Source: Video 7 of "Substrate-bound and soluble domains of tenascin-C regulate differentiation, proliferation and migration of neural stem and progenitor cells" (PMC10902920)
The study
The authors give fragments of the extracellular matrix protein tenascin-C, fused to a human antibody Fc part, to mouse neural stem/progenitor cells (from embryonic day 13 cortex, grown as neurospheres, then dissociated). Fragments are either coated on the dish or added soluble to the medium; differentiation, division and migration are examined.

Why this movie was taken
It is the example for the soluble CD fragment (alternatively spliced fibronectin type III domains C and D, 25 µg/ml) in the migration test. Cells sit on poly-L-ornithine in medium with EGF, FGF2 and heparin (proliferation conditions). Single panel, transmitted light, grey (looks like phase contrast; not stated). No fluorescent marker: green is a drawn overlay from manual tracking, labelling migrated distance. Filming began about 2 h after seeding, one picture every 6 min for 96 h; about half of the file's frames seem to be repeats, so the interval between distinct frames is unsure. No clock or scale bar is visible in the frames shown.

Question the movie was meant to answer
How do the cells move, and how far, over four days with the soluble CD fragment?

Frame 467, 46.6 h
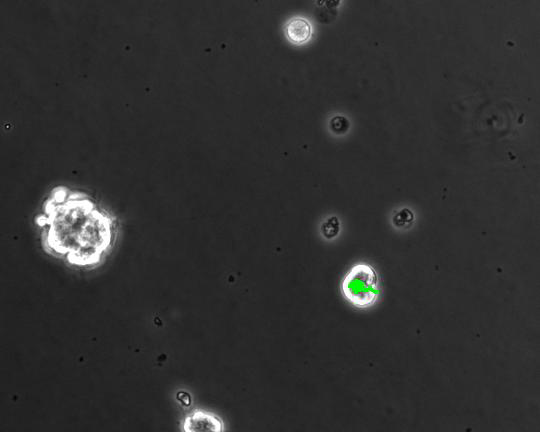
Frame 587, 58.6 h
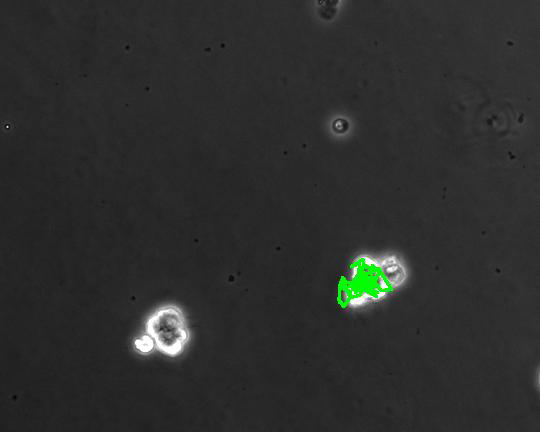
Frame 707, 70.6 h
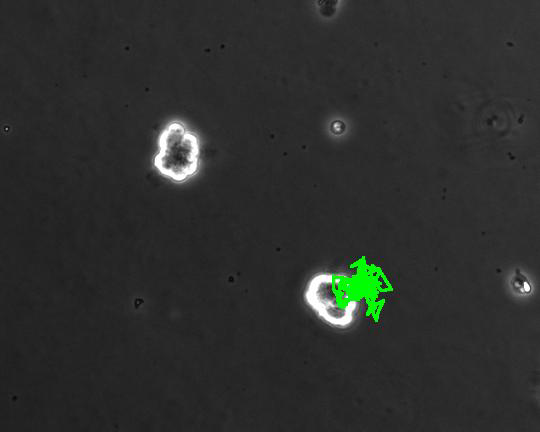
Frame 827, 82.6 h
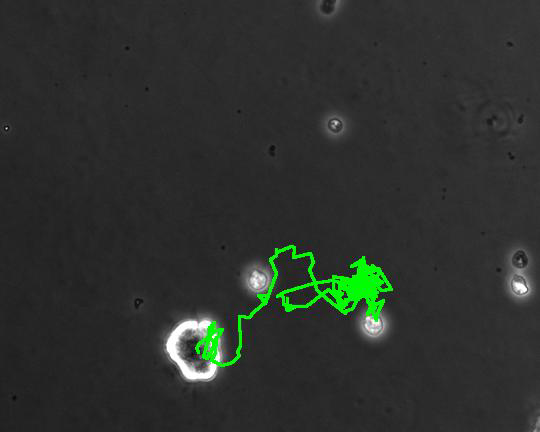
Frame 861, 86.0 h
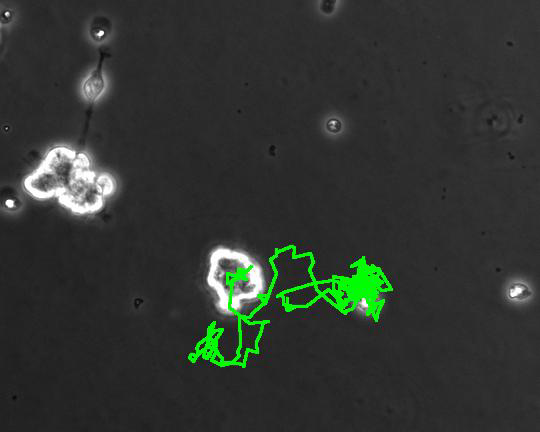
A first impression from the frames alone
The tracked group returns to, and spreads on, its long-occupied ground: a possible self-made home patch. Seen: for about 70 h the group sits on or loops over one small area. At about 71.3 h it runs left as a round mass, is back by about 72.6 h, sends out processes at 74.0 h and spreads strongly there at 76.6-76.8 h. Later, one released round cell that lay above this area at 85.0 h lies on it at 86.0 h. Known: neural progenitors can secrete matrix, and plain poly-L-ornithine offers only charge-based grip. Inference: long residence may have made this patch stickier, giving firm spreading there and a memory of place without lasting polarity. Against it: the group leaves for good after about 79 h, the other aggregate also extends a process elsewhere, and chance return is possible.

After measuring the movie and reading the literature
Cell cluster revisits its starting spot; cause unclear
One small cluster of mouse neural progenitor cells stayed near its starting point for about 70 hours, made one short trip and came back once before leaving for good, but the movie cannot show whether it had made that spot stickier, and the strongest spreading that could be scored was mostly outside the spot.

The tests that would decide the claim, matrix staining and seeding fresh cells on vacated sites, cannot be made from a movie, and the spreading test came out against it. What is seen is one group and one return. The group hardly moves for about 50 hours, then swings around the same spot until about 70 hours, within 37 pixels although its own shuffled steps would carry a random walker about 132; tracking jitter from the overlay exaggerates that contrast, but the manual trace is confined too. It then goes 87 pixels left and is back within 30 pixels four file frames after its farthest point. The round mass first elongates toward the old spot and the body follows. Return within 50 steps would happen by chance in about a quarter of such walks, so the return alone proves little.

The group does not mainly spread on its long-used ground. During the strongest spreading, 85% of the scorable process area lay where the group had spent less than two hours and none where it had spent over twenty. Processes reach outward by nature and the overlay hides the centre, so firm grip beneath the body is untested. The other aggregate put out processes over the same frames elsewhere. The released cell's visit is brief and its identity uncertain.

Of five other movies, two show a group returning to a resting area: the poly-ornithine control, Video 5, and Video 8, where a group twice regained a spot once held by another founder cell. I therefore tested 35 vacated founder sites against nearby ground. Dwell was raised overall (68 against 25.6 sampled frames) and in Videos 8 and 10 separately, but one Video 8 site gave 28 of the 68, the result without Video 8 was 28 against 17.5 (P 0.057), the number of sites visited was 17 against 12.5 (P 0.05), and the main movie apart from the group's own home gave nothing (P 0.43). The test was devised after seeing the case: a lead only.

The simplest account is loose anchoring by adherent cells or processes; the tether is inferred, and none is visible at full excursion. A cell-made patch and a flaw in the coating remain possible.

The paper shows the excursion in Figure 11B'' but plots only distance per day. Cell-made footprints and self-attracting walks are established in epithelial cells (PMC8257581). At most this is a weakly supported neural example.

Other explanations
Self-made sticky patch (about 20%). For: confinement and prompt return; in Video 8 one group settled within 15 px of a site vacated by another founder cell by frame 253 and returned to it (28 sampled frames; displaced control points mean 0.6, maximum 4). Pooled over 35 vacated sites in V7, V8 and V10 without the tracked group's own home, dwell was 68 v 25.6 sampled frames (P<0.001); V8 alone 40 v 8.1 (P<0.001); V10 alone 14 v 4.5 (P 0.001). Against: V7, the movie in question, shows nothing apart from the own home (14 v 13.0, P 0.43; 5 sites visited v 5.6); one V8 site supplies 28 of the 68; without V8, 28 v 17.5 (P 0.057) over 19 sites, 9 visited v 8.3; pooled visited sites 17 of 35 v 12.5 (P 0.05); V10 visited sites P 0.26; many sites in each movie were never revisited. The test was devised after seeing V8 and successive frames are not independent. V8's own group did not lastingly revisit its start site, held over 40 h. No residue at home (texture at the 31st percentile of random discs), but phase contrast would miss thin matrix.
Pre-existing sticky or uneven poly-ornithine (about 12%): predicts the same reuse and return; not separable here.
Chance or medium flow (about 13%): explains the return, not the earlier confinement.
Overlay artefact: rejected for the return, which is seen in the raw image; it does weaken the confinement numbers.

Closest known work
PMC8257581 (opened) is the nearest: MDCK, Caco2 and some RPE1 cells leave long-lived footprints (fibronectin and laminin stained for MDCK), adhere and spread better on conditioned ground, and move as self-attracting walks. Same: confined motion with return to visited ground. Differs: many single epithelial cells on patterned fibronectin, with staining and conditioned substrates; here one neural progenitor group and no stain. Left as new: only the cell type and a multicellular group, and that only if the cause were shown.
Abstract openings only: PMC10431708 (fibroblast tracks as spatial memory for cancer cells); PMC9013340 (tenascin-C and adult neural stem cell motility); PMC5118728 (poly-L-ornithine and progenitor migration); PMC3367915 (filopodial adhesion in neurosphere assembly).

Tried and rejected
Automatic tracks of Videos 5 and 8 in a check jumped to other objects; their slopes are discarded. First founder-site test (V7 P 0.054, V8 0.049, V10 0.21, V5 0.003) used coarse whole-field shifts, included the tracked group's own home in V7 and a V5 group still at its own site; replaced by the local-control test of a check. Slower steps near vacated sites appeared in V7 (P 0.03, own home included) but not in V8 (0.33), and V10 was in the opposite direction. In a check the V7 own-home 'vacated' frame (581) is false, caused by the overlay hiding the group, so own-home numbers are not used. Residue under home: none, with debris as positive control. Thread at full excursion: none seen. Spreading concentrated on long-used ground: not supported.

